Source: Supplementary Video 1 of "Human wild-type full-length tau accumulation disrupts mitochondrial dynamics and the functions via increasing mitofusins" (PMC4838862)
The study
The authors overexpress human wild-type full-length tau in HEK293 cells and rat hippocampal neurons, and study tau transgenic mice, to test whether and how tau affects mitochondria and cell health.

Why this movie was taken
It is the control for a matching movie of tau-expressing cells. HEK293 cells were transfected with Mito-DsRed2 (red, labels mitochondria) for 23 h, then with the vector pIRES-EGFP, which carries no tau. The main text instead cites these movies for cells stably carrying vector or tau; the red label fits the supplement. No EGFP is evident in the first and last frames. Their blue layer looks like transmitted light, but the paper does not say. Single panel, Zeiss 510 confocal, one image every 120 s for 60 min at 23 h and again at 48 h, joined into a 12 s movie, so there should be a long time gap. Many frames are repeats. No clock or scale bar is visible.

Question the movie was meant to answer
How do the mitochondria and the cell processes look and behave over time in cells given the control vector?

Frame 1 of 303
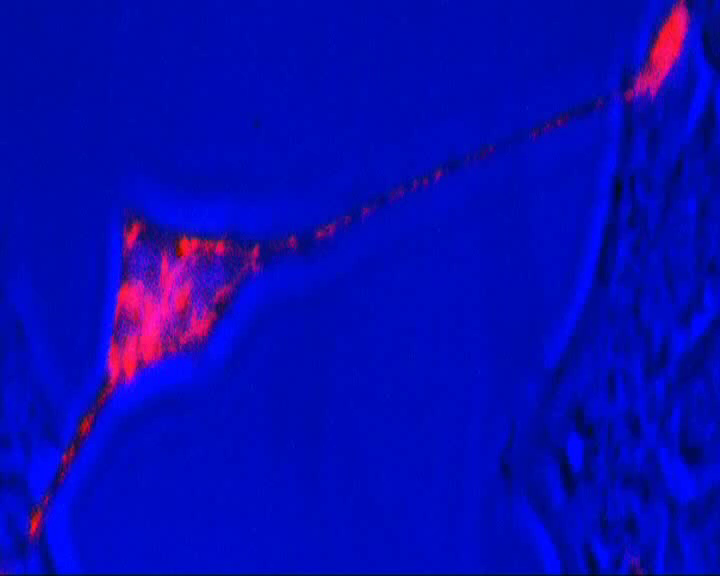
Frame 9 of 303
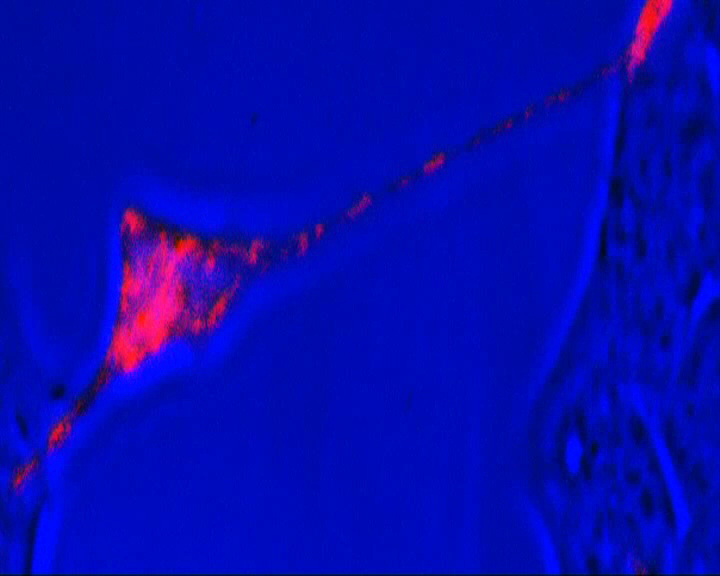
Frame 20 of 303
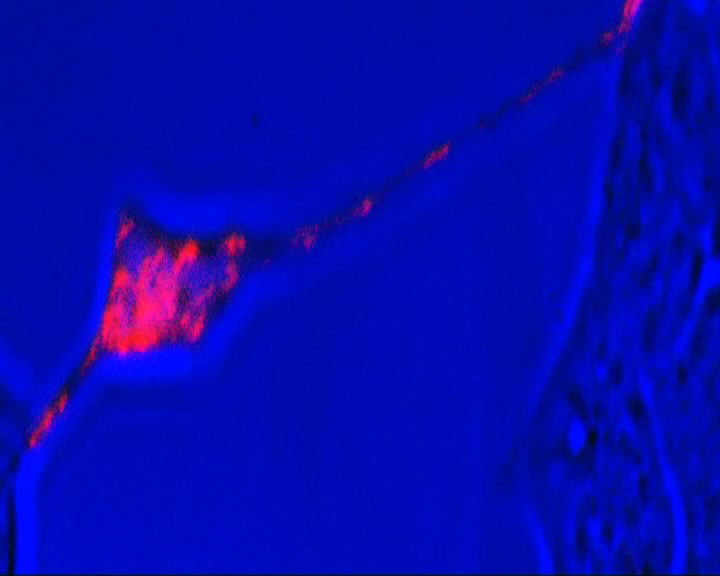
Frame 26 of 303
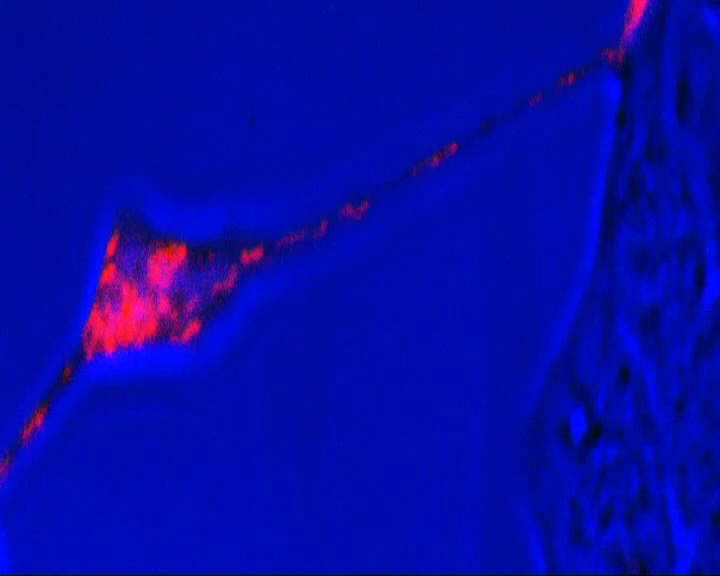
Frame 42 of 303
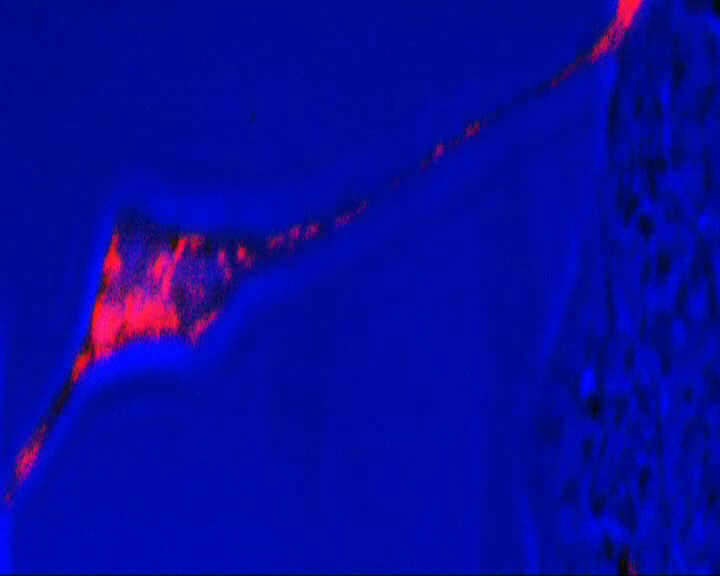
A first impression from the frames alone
One stretch of the long process holds a mitochondrion in nearly every sampled image. Seen: from about frame 9, sampled images repeatedly show a mitochondrial spot or segment at nearly the same distance along the long process. It persists while neighbouring spots come and go, the base cluster reverses direction several times, and the process swings sideways. The notes followed docking mainly in frames 51-142; the contact sheets suggest the same zone was already occupied in frames 9-45. Known: mitochondria can be anchored by microtubule or actin tethers and by ER contacts. Inference: this may be a place-based anchor, such as an adhesion, branch point, ER contact or calcium-rich spot, that is refilled by successive mitochondria rather than one organelle that never moves.

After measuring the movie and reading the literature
One spot in a cell process keeps mitochondria
In one process of one control kidney cell, a mitochondrion was seen within about 20 pixels of the same place on the dish in 48 of 50 distinct images, while the process swung and mitochondria farther out drifted; what holds it there, and whether it is one organelle or several, is untested.

A cell given empty vector sends a long process across open dish. The first reader saw a mitochondrion at nearly one distance along it in most stills and proposed a place-based anchor that is refilled. The sighting holds; the anchor is plausible; the refilling is not shown.

What could not be tested comes first. There is one process in one cell and no marker for adhesion, ER, actin or membrane. The test linking the spot to the bend of the process came out negative: bend and spot lay within 15 px in 15 of 35 bent images, no better than chance, with no correlation.

The file's 303 frames hold only 50 distinct images, in frames 1-156; the rest replays frames 55-122 and 76-156. Using each image once, and a debris speck as a dish mark, the brightest spot lay within 10 px of its median place in 36/50 images, 15 px in 44/50 and 20 px in 48/50. It was steadier against the dish (total SD 10.3 px) than against the cell body (14.1-15.9). In a straightened kymograph this 20 px window was occupied in 96% of images, more than block shuffles that preserve persistence (p=0.013 over the longer range).

Other results narrow this. The crowded body end was nearly as occupied (78-88%). The first 16 images alone were not significant. The tracks at the site break at images 7, 18-19 and 34, so neither one lasting organelle nor orderly replacement is demonstrated. At frames 105-117 a pair merges, splits and one leaves; fusion and fission, exchange or overlap would look alike. No track crossed the nearly empty stretch beyond, though fast passages would be missed.

The best reading, at about even odds, is a dish-fixed stretch that retains the leading mitochondrion: the spot slips back and reappears, and stays when neighbours withdraw. The stretch lies near where the process moves sideways least and thins slightly, but this is proximity, not cause. The main rival is ordinary immobility: the authors score roughly 45% of mitochondria in vector cells as immobile (Supplementary Fig. 1b). A meeting of two cells' processes and focus effects are less likely.

The paper reports mobility fractions but no fixed site. The nearest opened work has stationary axonal mitochondria retaining passing partners and docked mitochondria tied to a substrate-fixed array near the body. What remains new is one HEK293 example. The second process shows no such site, and the tau movie cannot test it.

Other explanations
1. Ordinary immobile or oscillating mitochondria with no special place (about 35%). For: Supplementary Fig. 1b shows roughly 45% immobile and 33% oscillating in vector cells (read off the bars); a neighbour lane lasts images 11-36 (s -22..+7); bend test negative. Against: the slips followed by return to the same place, and more than one track there.
2. Contact of two cells' processes near x~360, with separate mitochondrial populations (about 10%). For: the far end runs into a bright red structure; nearly empty gap. No membrane label; cannot be tested.
3. Focus (about 5% as full cause): only that stretch is in the optical plane. For: outer spots dimmer. Against: outer lanes are followed far beyond the gap. No z data.
A taper that hinders entry is a variant of the best reading: the width step is slight, and mitochondria do occupy the thin strand.
Excluded: replayed frames, stage drift. The dark dot in the blue layer is not evidence for a structure, because blue dips track red both at the site and distally (r=-0.7).

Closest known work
Nearest opened: PMC4705540: stationary mitochondria in fly axons fuse and divide with moving ones and may retain passers. Same: a stationary mitochondrion that meets partners. Differs: axons; no position measured against the dish.
PMC5544698 (opened): docked mitochondria follow the microtubule array, which near the cell body is stationary to the substrate, with adhesion suggested to slow movement. Same: dish-fixed docked mitochondrion. Differs: neurons, no single recurring site.
PMC6160218 (passages opened): mitochondria at the boundary between varicosity and thin axon; frozen neurons, no dwell time.
PMC6751374 (opened): syntaphilin docking at growth cones. PMC5793800 (opened): Miro/Myo19 and actin anchoring in non-neuronal cells.
Not opened, abstracts only: PMC6160719, PMC9406316.
Left as new: only the single-cell example in HEK293, steadier against the dish than against the body.

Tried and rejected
Hinge claim: my first draft tied the spot to the bend; the per-image test did not support it (15/35, p=0.18 and 0.43, rho -0.11), so it is dropped from the title and kept only as spatial proximity. One organelle throughout: not supported, site tracks break at images 7, 18-19 and 34. True barrier: not claimed. Frame replay and drift as causes: excluded. Blue-layer dot as an adhesion: rejected. Second process: no fixed site. Tau movie: unresolved. Early images alone: not significant.

